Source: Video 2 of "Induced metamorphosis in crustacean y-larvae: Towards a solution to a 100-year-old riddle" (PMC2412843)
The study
Y-larvae are planktonic crustacean larvae whose adults have never been identified. The authors collected them off Sesoko Island, Okinawa, reared nauplii to the y-cyprid (the last larval stage known before this work, with six pairs of thoracic swimming appendages), and exposed single y-cyprids to the crustacean molting hormone 20-hydroxyecdysone (20-HE; main experiments at 1.04–2.08 µM, 24–28°C) to test its effect on development.

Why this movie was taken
It documents one individual at three phases, shown one after another in a single view, so expect cuts with time gaps. The caption does not give the dose, but the methods imply 20-HE treatment. Species is not stated. It is light microscopy without fluorescent markers; dark pigment and brownish tones are natural. Selected specimens were filmed in seawater on glass slides (up to 40× objectives). No clock or scale bar is visible in the frames supplied; frame interval and playback speed are not stated.

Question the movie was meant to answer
How do the form, position and movement of a hormone-treated y-cyprid individual change, if at all, across the three phases?

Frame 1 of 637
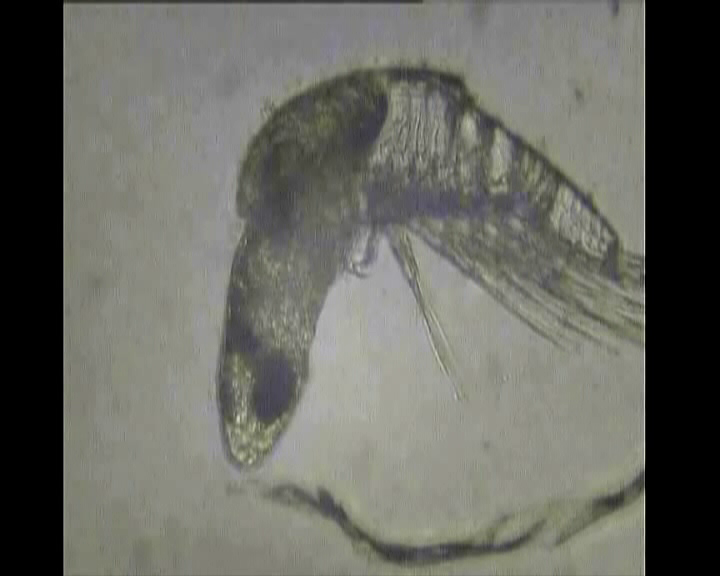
This is a y-cyprid, the dispersal stage of a facetotectan crustacean. Such larvae carry a head shield, paired compound eyes, hooked antennules, six pairs of swimming limbs on the thorax and a short abdomen. Thoracic muscles sweep the setose limbs backward to propel the animal. In arthropods generally, 20-hydroxyecdysone makes the epidermis detach from the old cuticle, build a new one and moult. Adding it asks whether the y-cyprid is ready to become something beyond the last known larva, and what form that takes.

The individual is far from a streamlined swimmer here. Its body is sharply bent, and a granular, smooth-surfaced lobe extends from beneath the front of the head shield. The lobe shows no obvious limbs and holds a dark body, possibly a compound eye, near its tapered end. Dark tissue of the same texture fills the shield and ends behind in a smooth, rounded margin. Behind that margin the thorax is clear, crossed only by wavy lines. These look more like folds and ridges of cuticle than limb muscle: the spent shell of another y-cyprid in this study has the same pattern, whereas a swimming y-cyprid has a thorax filled with tissue. Soft tissue has therefore probably withdrawn from the thorax and is leaving through the front, though a flexed head cannot be excluded from one frame. Most swimming setae still trail backward, with one slender process splayed apart. A small hooked structure beside the lobe could be an antennule or labrum. Motion cannot yet be judged.

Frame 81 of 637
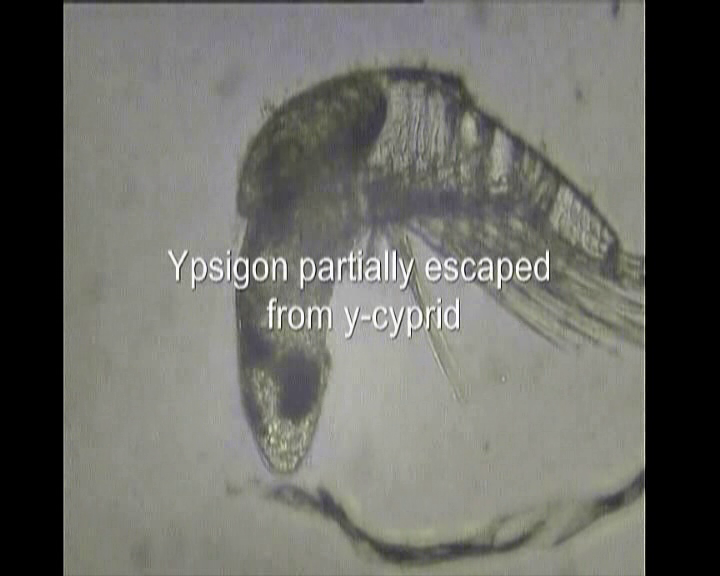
The emerging animal is moving on its own. The on-screen caption names it an ypsigon, partly escaped from the y-cyprid, so the smooth lobe is the new stage and not a flexed larval head, as I had left open. It bends from where it leaves the old shell, swinging its free end toward the ventral, thoracic side and carrying the dark internal body along. The head shield, thorax and swimming setae stay put, so this is neither drift nor a swimming stroke of the larva.

With no limbs visible on the exposed part, muscles in the soft body wall probably do the bending, working against internal fluid; shortening on the thoracic side would curve the body that way. Such bending may help work the rear free of the old cuticle, but I see no further emergence. The exposed length hardly changes, the tip stays tapered, and the rounded rear margin of the tissue still inside the head shield does not move. The ypsigon's rear thus probably still fills the shield, held in place while the front swings, and the still limbs fit the clear, apparently emptied thorax.

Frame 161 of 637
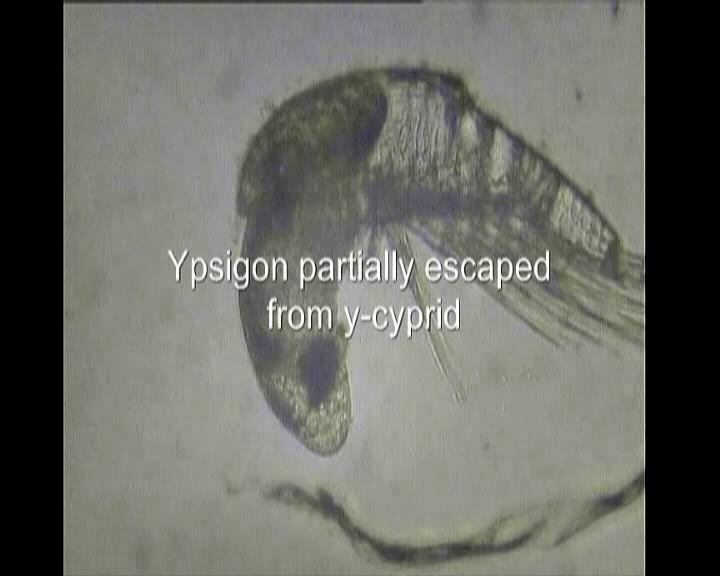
The ypsigon keeps bending in the same direction, curling its free end further toward the vacated thorax in one slow, continuous sweep with no visible return stroke. The curve now lies mostly in the distal part: the outer flank bulges while the thoracic flank is drawn in, and the once-tapered tip becomes blunt and rounded. That pattern fits sustained shortening of the body wall on the thoracic side, with incompressible tissue and fluid shifting into the end, although some rotation of the body could also change the tip's outline.

The dark body travels with the surrounding granular tissue and keeps about the same distance from the tip, so it is carried passively; its narrower profile may reflect squeezing or a turned view. The head shield, thorax and setae remain still, and the exposed length does not clearly grow. The bending is therefore the animal's own activity, but it has not yet visibly advanced its escape.

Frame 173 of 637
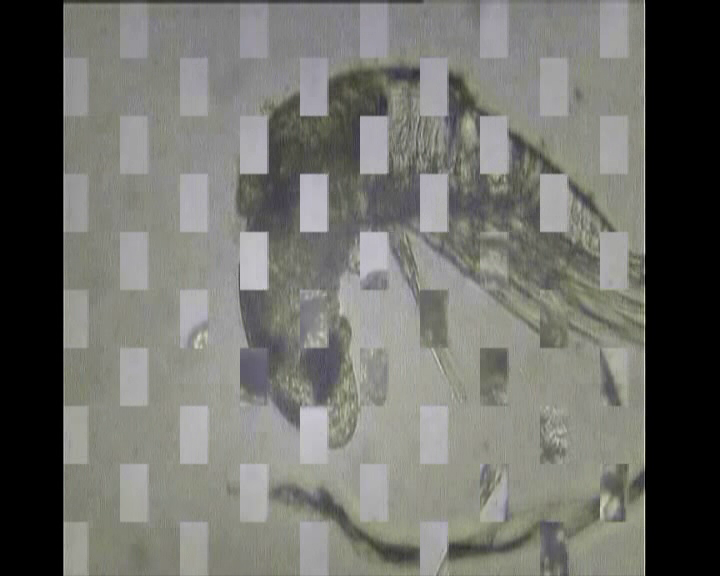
The ypsigon keeps flexing toward the thorax: before the cut its rounded tip moves a little further that way and lifts slightly toward the old shell. With the caption gone, the thoracic flank shows a notch beside the dark internal body, with the granular end bulging just beyond it. Such a crease is what a thin, pliable body wall would form on the inside of a bend as it shortens and buckles, which supports active bending by a soft trunk, although the caption had partly covered this spot and the notch may not be new.

The head shield, the clear thorax and the setae remain still, and no more of the body has clearly come out, so the bend still produces no visible escape. The tiles of granular and dark material breaking through are the next sequence wiping in, not tissue change, and they are too fragmentary to show how far emergence has progressed.

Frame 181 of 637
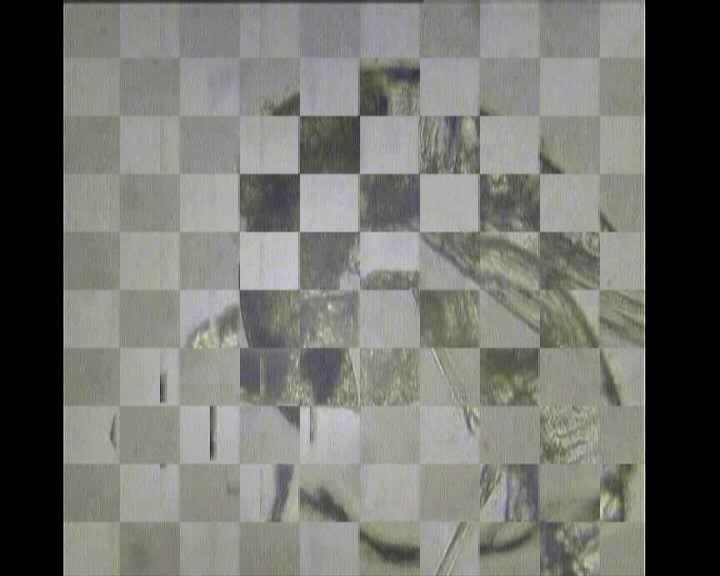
No new movement of the ypsigon can be followed here, because the first phase is being replaced by the second. What remains visible of the old view, the clear thorax and trailing setae, stays still, and the bent tip is now mostly hidden.

The incoming pieces do suggest that the ypsigon lies in a different posture in the second phase. Granular, bright-flecked tissue with a smooth upper margin stretches away from a patch of wavy lines like those of the emptied thorax, probably larval cuticle. The most conspicuous dark body lies exactly where it did during the bend, so it belongs to the old view; a smaller dark patch beside it may belong to the new one. This would fit a trunk that is more extended, and perhaps further out of the larval cuticle. However, the wavy lines and setae also sit at a new place and angle, so the whole animal has been turned or reframed, and magnification may differ. Further emergence during the gap is therefore possible but not yet shown.

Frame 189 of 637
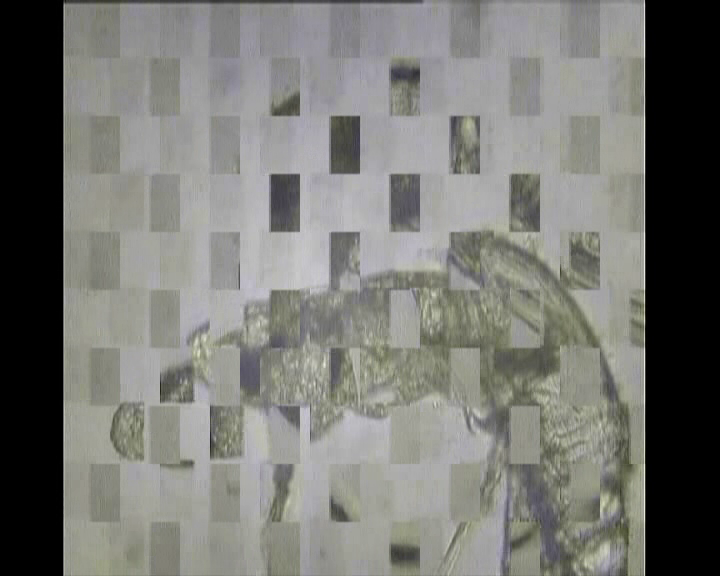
The ypsigon now appears as a long, granular trunk projecting from the curved larval exoskeleton, which strengthens the idea that more of it came free during the gap between phases. A nearly continuous back runs from beside the arc of the shell. The opposite margin looks uneven and scalloped, as a thin, pliable body wall might, but fragments that do not match could give the same outline. I see no definite limbs on the exposed part. Faint crosswise bands near the shell could be wrinkles or muscle in tissue still being drawn out, rather than segments. The old shell keeps wavy lines like those seen across the clear thorax in the first phase, as expected of cuticle left behind.

The rounded granular fragments at the far end do not join cleanly, so total length, degree of escape and any new bending must wait for the uninterrupted view.

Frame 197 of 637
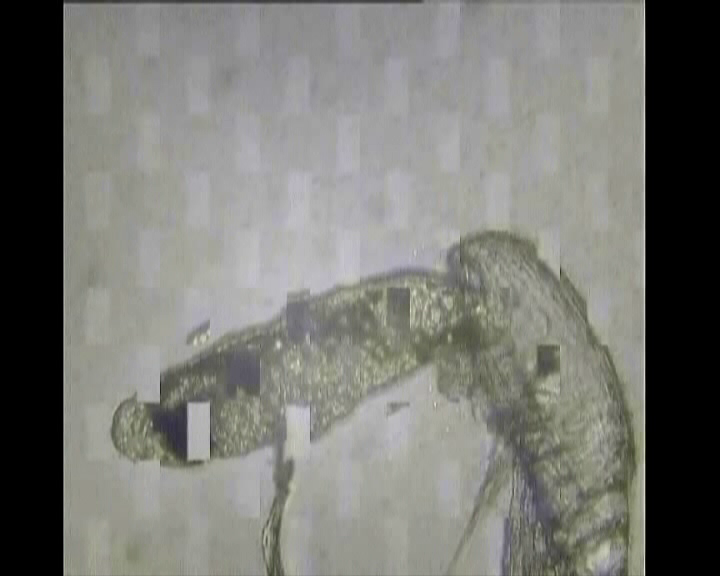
The ypsigon is now seen as one long, slender trunk projecting from the larval exoskeleton. Its granular contents run continuously from the rounded free end to the shell opening, inside a thin, smooth margin and with no obvious limbs. More of the body is exposed than in the first phase, so it probably advanced during the gap, although the changed view prevents measurement. The bright granules may be lipid or yolk-like reserves, but transmitted light cannot identify them.

The dark body lies just behind the rounded tip, as it did in the first phase, so the pigmented end is still the one that leads. The head shield, which held dark tissue during the first phase, is now paler than the trunk and striated, as expected if the tissue has moved out; its wavy lines are probably folds and ridges of cuticle. The trunk's lower margin is smoother here than the fragments suggested, but this change accompanies the clearing transition, so I cannot count it as bending or emergence.

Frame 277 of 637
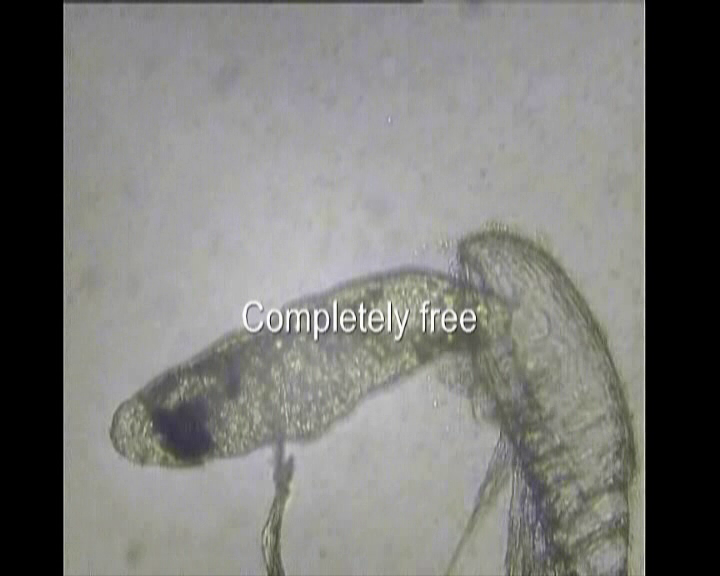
The caption now calls the ypsigon completely free, so most of the exit happened during the gap between phases. Its granular rear narrows to a blunt end within the outline of the shell, probably seen through clear cuticle or overlapping it, though this view alone cannot rule out a remaining attachment. The pale, striated shell with its limb setae is therefore best read as a shed exoskeleton.

The ypsigon is a simple, limbless, slug-like sac with a thin, gently wavy margin, as a soft, pliable wall would have; before the caption covers it, a small step-like fold shows on the back at mid-trunk. The branched strand touching its underside seems to continue faintly across the trunk, so it probably lies against the animal. The large dark mass and a smaller dark patch behind it may be remnants of the larval compound eyes.

The free animal shows no clear bending or crawling here: its tip, dark mass and granules hold their places. This could be a pause between contractions.

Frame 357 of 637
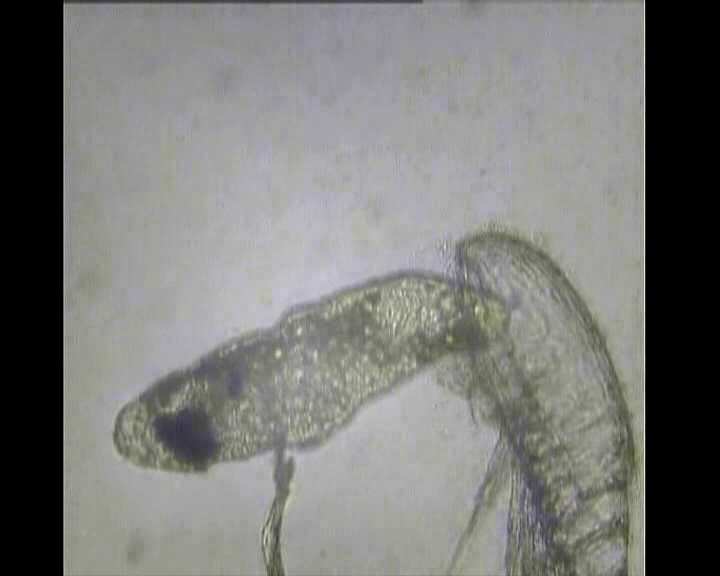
The freed ypsigon is flexing weakly, so the stillness in my last note was a pause and not loss of movement. The front end, carrying the dark mass, first lifts toward the back by about 4% of the trunk length, then drops a little below its starting level, and the tip draws back slightly. As the front lifts, the rear shifts the opposite way, so the trunk flexes slightly along its whole length. The step-like fold on the back at mid-trunk, present before the caption, sharpens and is joined by a second dent, then eases again.

Uneven shortening of body-wall muscle probably buckles the thin covering and pushes soft contents around. The granules shift, and the dark mass changes outline as it moves, suggesting that it is deformed or slightly rotated with the surrounding tissue. The front edge of the shell is tugged slightly toward the animal and released in step with the rear, while the limb setae hardly move. The rear is thus still in mechanical contact with the shell, perhaps lodged in its opening, and these contractions produce no visible crawling. The empty larval limbs remain passive, consistent with movement now belonging to the limbless body alone.

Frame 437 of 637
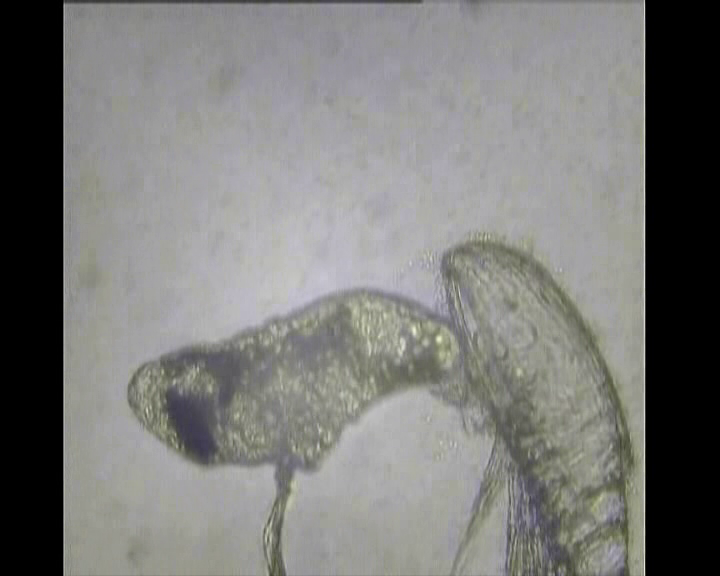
The ypsigon now contracts strongly and pulls its rear out of the shell's outline, opening a clear gap. The shell's front edge is dragged a little way after the animal as the rear withdraws, and stays there once the gap opens. The rear was therefore probably gripped or stuck lightly by the shell until it slipped out, and nothing visible tethers it now. The trunk shortens by about a fifth and deepens at its middle, as expected if body-wall muscles squeeze a nearly constant volume of fluid and tissue.

The rear first lifts toward the back, whose wall wrinkles while the underside pulls straight. It then swings down more quickly, smoothing and arching the back as the underside becomes concave, and ends beside the shell again. Both flanks therefore appear able to shorten, probably by opposing longitudinal muscles, although elastic recoil may help the return.

Up front, the tip lifts before the rear comes free and later draws back slightly, and the dark mass narrows, probably squeezed or turned. The animal bends vigorously without clear crawling. The empty larval limbs stay passive.

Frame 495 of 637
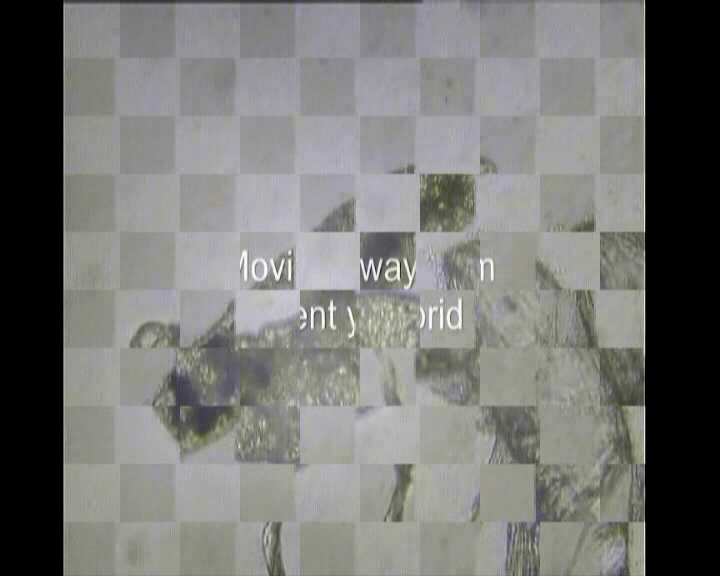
The freed ypsigon relaxes and then contracts again at its front end, so its body can bend in separate regions. After the vigorous bend, the rear eases back a little until it again meets the shell's edge. The trunk then holds its arch almost unchanged, as expected if body-wall muscles slacken or keep a steady tone. Next, rather quickly, the tip lifts toward the back and narrows into a small knob, while the dark mass slims, tilts and is carried up and toward the tip. Local shortening on the dorsal side probably causes this by turning the whole front end upward. The rear barely responds, so the contraction does not pass along the body as a crawling wave.

The third phase then begins to replace this view. Its partial caption appears to announce movement away from the spent y-cyprid. The incoming fragments suggest a granular trunk lying obliquely, with a dark mass toward one end, but they cannot yet show locomotion or separation.

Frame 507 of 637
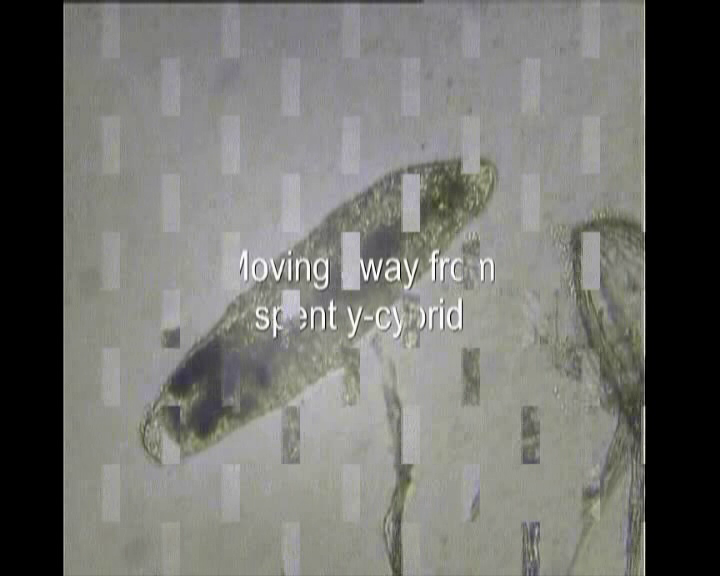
The ypsigon now lies fully clear of its shed larval exoskeleton, with open water between its blunt rear and the shell's edge. In the second phase the rear ended beside the shell after its strongest contraction, so separation has increased during the unfilmed gap. Because the gap is judged against the shell, reframing alone cannot explain it. Repeated bending could have pushed the animal away, but currents or handling on the slide could also have helped, and no crawling is visible yet.

The arched body has become a fairly straight, limbless spindle, as expected when both flanks relax and internal fluid spreads evenly. Dark masses still fill the front, while a fainter patch lies mid-trunk, so the pigment may not all be eye remnant. Pale, finely granular tissue fills the front tip ahead of the pigment. The outline changes accompany the clearing transition, so active movement cannot yet be judged.

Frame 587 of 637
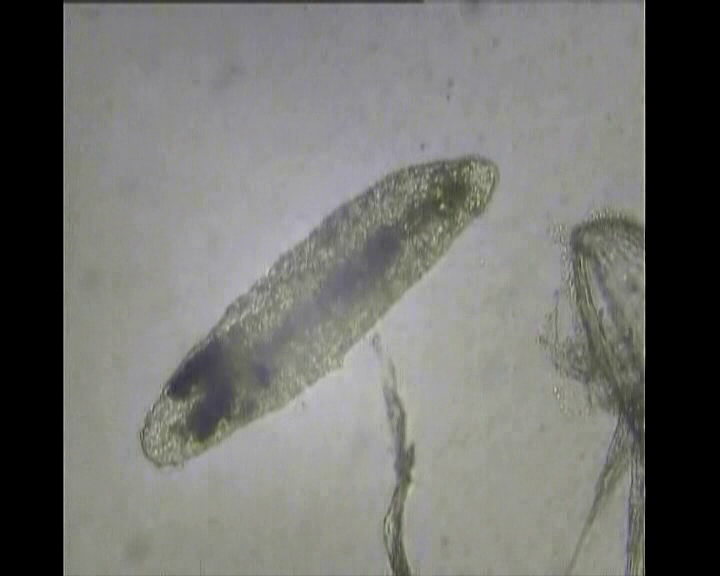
The freed ypsigon stays in place here but is not wholly at rest: despite the caption "Moving away from spent y-cyprid", it does not crawl. Its front end makes one small nod toward the back, by about 1% of body length, and then returns. The shell does not move at all and the rear hardly does, so this is a weak local contraction and not drift. It resembles the front-end bending of the second phase at much lower strength. No constriction travels along the trunk, so the separation arose before this clip or accumulates too slowly to see here.

The fading caption uncovers a blurred dark band running lengthwise through mid-trunk, toward the rear. It was hidden, not newly formed, and its soft edges suggest that it lies deep in the body. It could be larval tissue being broken down or an internal organ. The front pigment forms two lobes around paler tissue, as displaced remnants of paired compound eyes might.

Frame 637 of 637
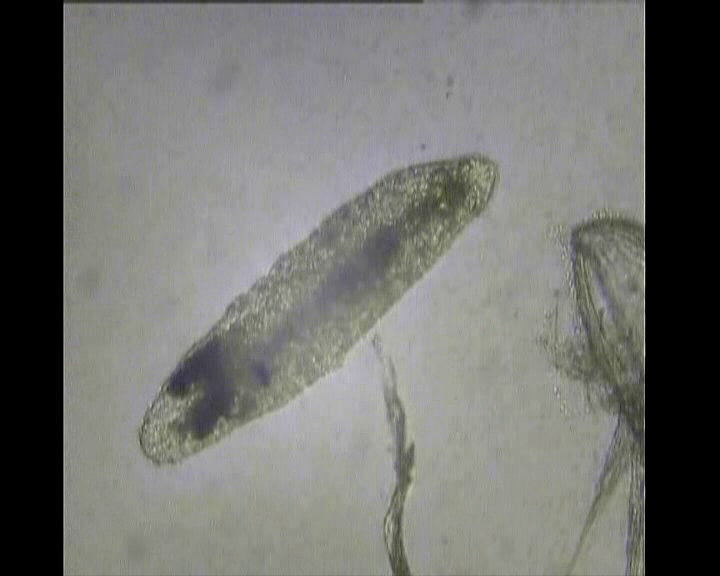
The ypsigon keeps up weak movements to the end of the clip without going anywhere. Its front end nods toward the underside by about 1% of body length, returns, and then bends slightly toward the back and holds there, carrying the two-lobed front pigment with it. The blunt rear keeps the same distance from the shed exoskeleton, which does not move, and no constriction travels along the body. Both flanks of the front can therefore still shorten, probably by local body-wall muscle, but such small bends give no thrust. The clip shows separation already achieved, not crawling in progress.

Across the three phases, this individual has left a limbed, armoured larva as a limbless sac that moves only by bending, with its pigment probably left from the larval eyes. In rhizocephalan barnacles, a similarly simple, worm-shaped stage, the vermigon, enters a crab host (PMC2678073). The ypsigon's lost limbs and flexible trunk would suit such a parasitic life, but no host or invasion appears here. Other work reports that 20-HE induces this moult (PMC9671813), but one individual without an untreated comparison cannot prove it.

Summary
The animal remodels its body during a moult: tissue withdraws from an armoured, limbed y-cyprid cuticle and leaves as a soft, limbless ypsigon. No clock is shown, so times are frame numbers. In phase one (frames 1–173), the thorax already looks emptied and dark tissue, probably the ypsigon's rear, fills the head shield. The pigmented front projects and curls toward the thorax, while the shield, thorax and swimming setae stay still. The exposed length does not clearly grow. In phase two (from about 197), most of the exit has happened off camera, with the rear still inside the outline of the pale shell. The ypsigon pauses, then flexes weakly by 357, tugging the shell slightly. Between 357 and 437 it shortens by about a fifth, pulls its rear clear and swings it back. Before 495 the tip contracts separately. In phase three (507–637), it lies straight and apart from the shell, and only its front nods slightly. Body-wall muscles acting on incompressible contents probably produce the bending; no muscle is resolved. The pigment is probably left from the larval compound eyes.

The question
The movie answers this partly. Form changes clearly: a limbed larval shell with a protruding soft lobe (frame 1) gives rise to a limbless, granular, slug-like body (277) and then a straight spindle (637). Position changes from partly enclosed (1–173), to overlapping the shell (277–357), to pulled clear but still beside it (about 387–481), to separated by open water (507–637). Movement changes from one-sided curling (1–173), to flexion in both directions and local tip contraction (357–495), to small nods of the front in place (about 553–637). Most of the exit and of the separation fall in the gaps, so neither crawling nor the cause of the separation is shown. Without a stated dose or an untreated control, the movie cannot show that 20-HE caused the moult.

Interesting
1. The trunk bends regionally: the rear swings strongly, later the tip contracts alone (357–495), and at the end only the front nods (about 553–637). This could mean separately controlled muscle groups, useful for wriggling through a host opening. I am sure of the regional bending, unsure of its control or use. Phalloidin and nerve staining, plus filming in narrow channels or soft gels, would test it.

2. The thorax is already clear while dark tissue still fills the head shield (1–173), and the wavy lines that remain match the spent shell of another y-cyprid in this study. Tissue therefore probably leaves the thorax before the head, through the front of the larva. I am fairly confident of that order, but the fate of the swimming muscles, broken down or withdrawn, is unknown. Sectioning and staining muscle and dying cells before, during and after the moult would show it.

3. Front pigment persists and a blurred dark band lies deep in mid-trunk (507–637). The pigment may be degenerating eyes; the band may be an organ, reserves or larval debris. Persistence is clear, identity is uncertain. Electron microscopy, opsin staining and tracking single animals for days would help.

